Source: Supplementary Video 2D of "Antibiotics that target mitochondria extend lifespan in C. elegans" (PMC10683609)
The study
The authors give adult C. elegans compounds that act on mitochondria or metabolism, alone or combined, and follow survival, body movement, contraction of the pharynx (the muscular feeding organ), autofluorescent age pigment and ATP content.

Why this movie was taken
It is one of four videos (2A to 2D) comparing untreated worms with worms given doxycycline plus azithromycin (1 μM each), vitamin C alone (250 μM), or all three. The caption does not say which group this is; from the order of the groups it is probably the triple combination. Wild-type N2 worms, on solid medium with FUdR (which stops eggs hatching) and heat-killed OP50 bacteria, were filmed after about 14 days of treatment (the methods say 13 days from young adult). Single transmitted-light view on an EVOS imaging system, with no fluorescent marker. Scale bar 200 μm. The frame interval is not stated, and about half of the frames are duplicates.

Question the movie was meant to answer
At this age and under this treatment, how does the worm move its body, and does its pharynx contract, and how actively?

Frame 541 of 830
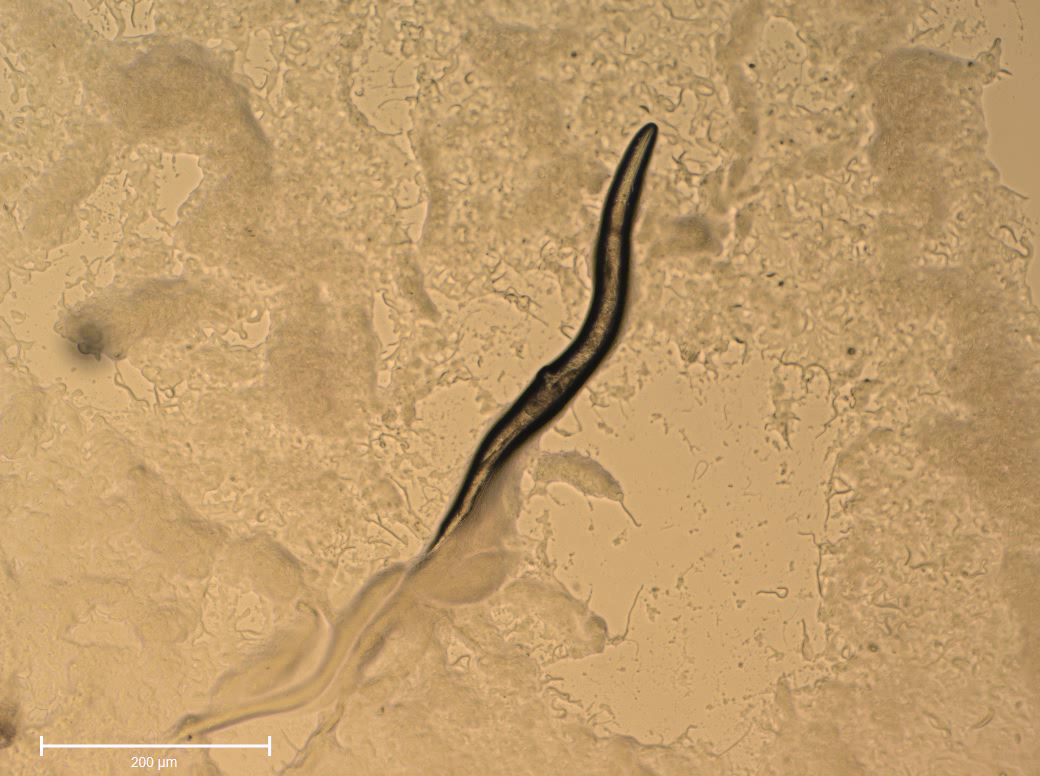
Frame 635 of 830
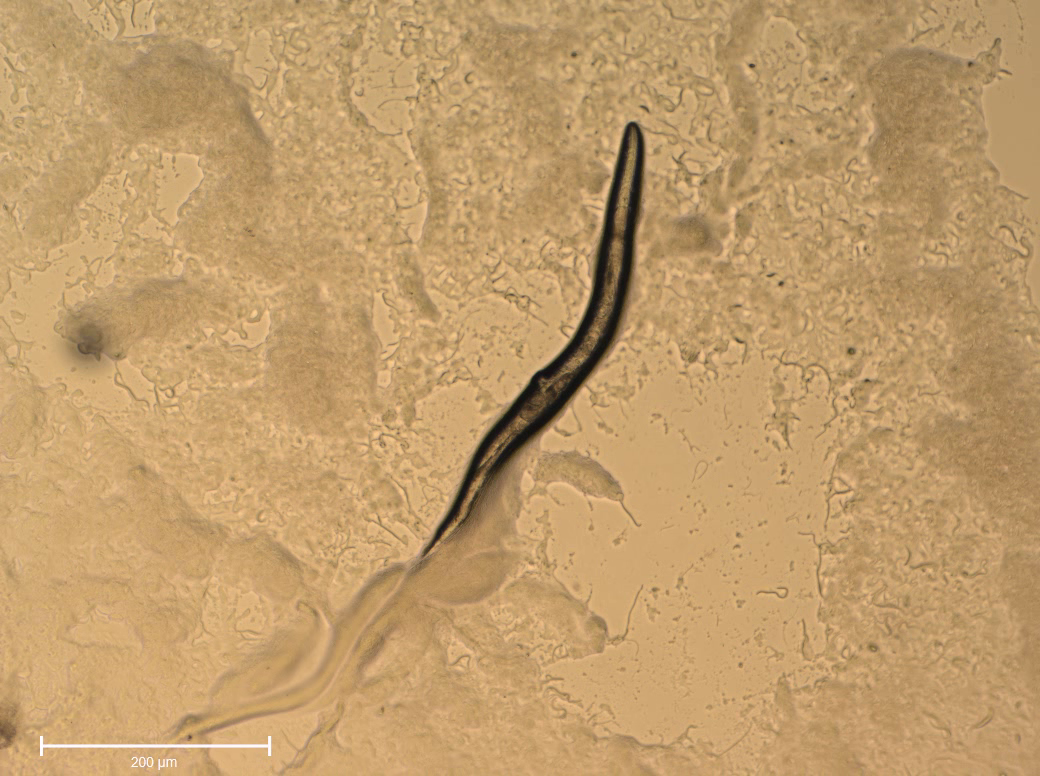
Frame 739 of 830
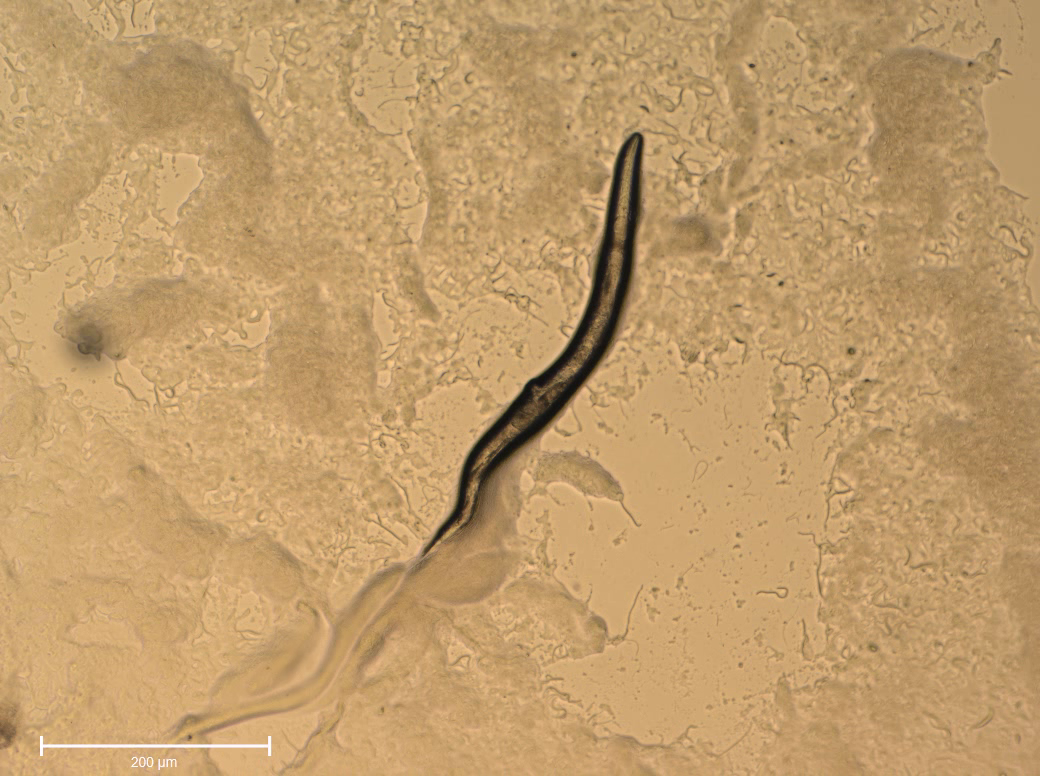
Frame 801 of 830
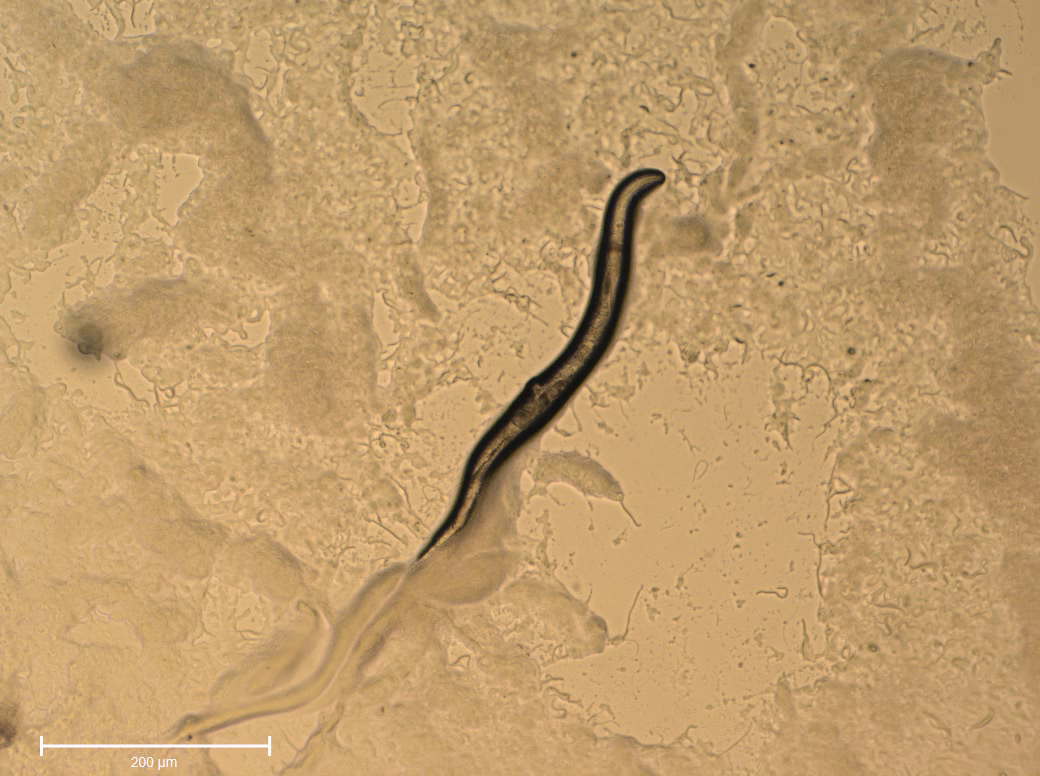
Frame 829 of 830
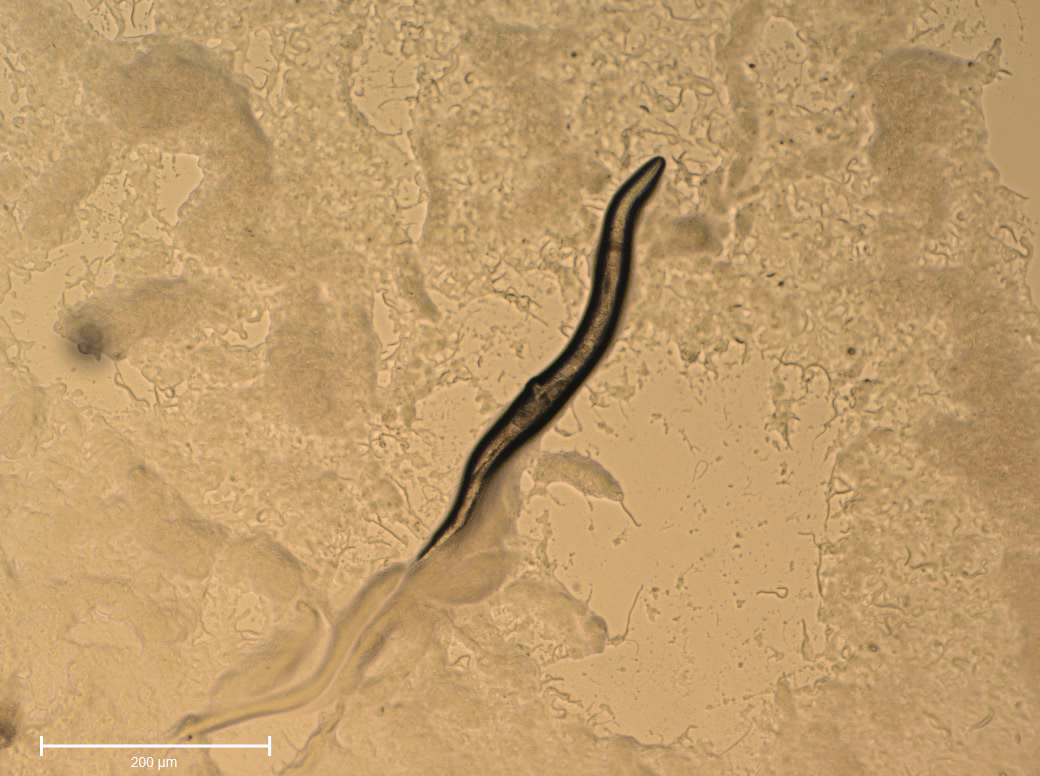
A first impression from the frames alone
Posterior then anterior body contraction in order, as in a defecation cycle, in an otherwise non-crawling old worm. Seen: the vulva-to-tail length falls by about 15% from frame 653, with tail and front pulled toward each other. From about frame 755 the nose-to-vulva length falls by about 9%, mostly ahead of the neck crossband. Known: the defecation program runs posterior contraction, then anterior contraction, then expulsion, and the first step is triggered by intestinal protons rather than motor neurons. Inference: the gut pacemaker and rear muscle still work, so the weak trunk movement is more likely a drive or behavioural-state effect than muscle failure. The background did not set out to measure this.

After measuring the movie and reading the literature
Old, barely moving worm performs a defecation-like cycle
In one event in one film, a two-week-old worm that hardly crawls squeezes its tail end and then, as that relaxes, its head end, in the order young worms use when they defecate, although no expulsion can be seen.

What cannot be tested comes first. There is one event in one worm; the frame rate is unknown; expulsion is not seen, although the tail lies in shadow; and the treatment group is presumed. Rhythm, cause and any drug effect are therefore untested.

The two shortenings themselves are in the pixels. I straightened the worm in every kept frame and followed eight internal landmarks. Until frame 649 the distance from vulva to tail never falls more than 3.4%. From frame 655 it shortens quickly, is nearly complete by 673, holds, and is half relaxed by 737; the peak loss is 13.9%, and 17.9% in the most active stretch. Both edges shorten and that stretch widens by 10%: a squeeze, not a bend. The tail bends only as it relaxes.

From frame 753 the head and neck shorten, by 20% ahead of the neck band and 9% just behind it, while the tissue from there to the vulva hardly changes. This second step needed a stricter test, because earlier head bends alone gave up to 15.6%. Among equally straight heads, the shortest earlier value was 8.4% below baseline in 168 frames, against 18.8% in the event. One measurement went against me: at a fixed place the head widens by only 1.5%, no more than before, so I withdraw an earlier figure of 7%. The background does not move or lose focus.

The order and places match the paired contractions of the defecation programme. The nearest paper that I opened measured them by body length in young worms, 4.5 s apart, with the same lopsided tail relaxation (PMC4657007). If that interval held here, the clip would last about 38 s, which would leave room for only one cycle. I put this reading at about 90%.

No clear second pair appears in five other clips; only two were tracked, and a rear shortening in 2C occurs as the worm slides with its head curled.

The first reader went further, taking poor crawling as low drive rather than weak muscle. Rear and head muscles can contract, but the mid-trunk was not recruited, and a squeeze triggered by the gut says nothing about nerve-to-muscle signalling. That remains open.

The source paper's text, Figures 4 and 5 and Supplementary Figure 4 report survival, ATP and age pigment, not defecation. What is left as new is one example of a familiar behaviour in an old, barely moving worm.

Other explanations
1. Locomotor or foraging bends: about 5%. Against: two-sided, widened, straight rear at peak; straight-head comparison -18.8% versus -8.4%. For: late head bending (36-47 degrees at 793-801) adds to the anterior figure, and head width barely changes.
2. Isolated muscle spasms of a failing worm, in this order by chance: about 4%. Against: order, sites and relaxation match the programme. For: only one event.
3. Drift, focus, repeated frames or segmentation: under 1%.
The further claim that weak trunk movement reflects drive rather than muscle failure: cannot tell, about 50%. Rear and head muscle work, but arc 160-285 was not recruited, and since pBoc bypasses motor neurons, failed nerve-to-muscle signalling looks the same. A working, rhythmic pacemaker is not shown by one event.

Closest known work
Nearest opened: PMC4657007: body-length detection of pBoc and aBoc in L4 and young adult worms, 4.5 s apart, about 60 s cycle, asymmetric pBoc relaxation. Same two-step pattern. What is left as new: only one example in an old, presumed antibiotic-treated, nearly stationary worm.
PMC7293546 (opened): egg-laying adults defecate less often than younger animals; cites Bolanowski 1981 on behavioural ageing, which I could not open. Differs: frequency, not regional contraction.
PMC10988289 (abstract only): sams-1 mutants skip expulsion more often with age.
PMC9120479, PMC9374441 (abstracts only): enteric neuron spikes; intestinal clock.

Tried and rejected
A first midline run clipped the nose at y=130, redone; one rerun returned nothing and one tracking script stopped on an error for 2C, redone in a check. The 7% head widening did not survive a fixed-place remeasurement, 1.5%, and is withdrawn. The expulsion search is inconclusive. The grinder clock is a ratio and may be aliased. In 2A and 2C the last tail stretch and the coiled head are unreliable.

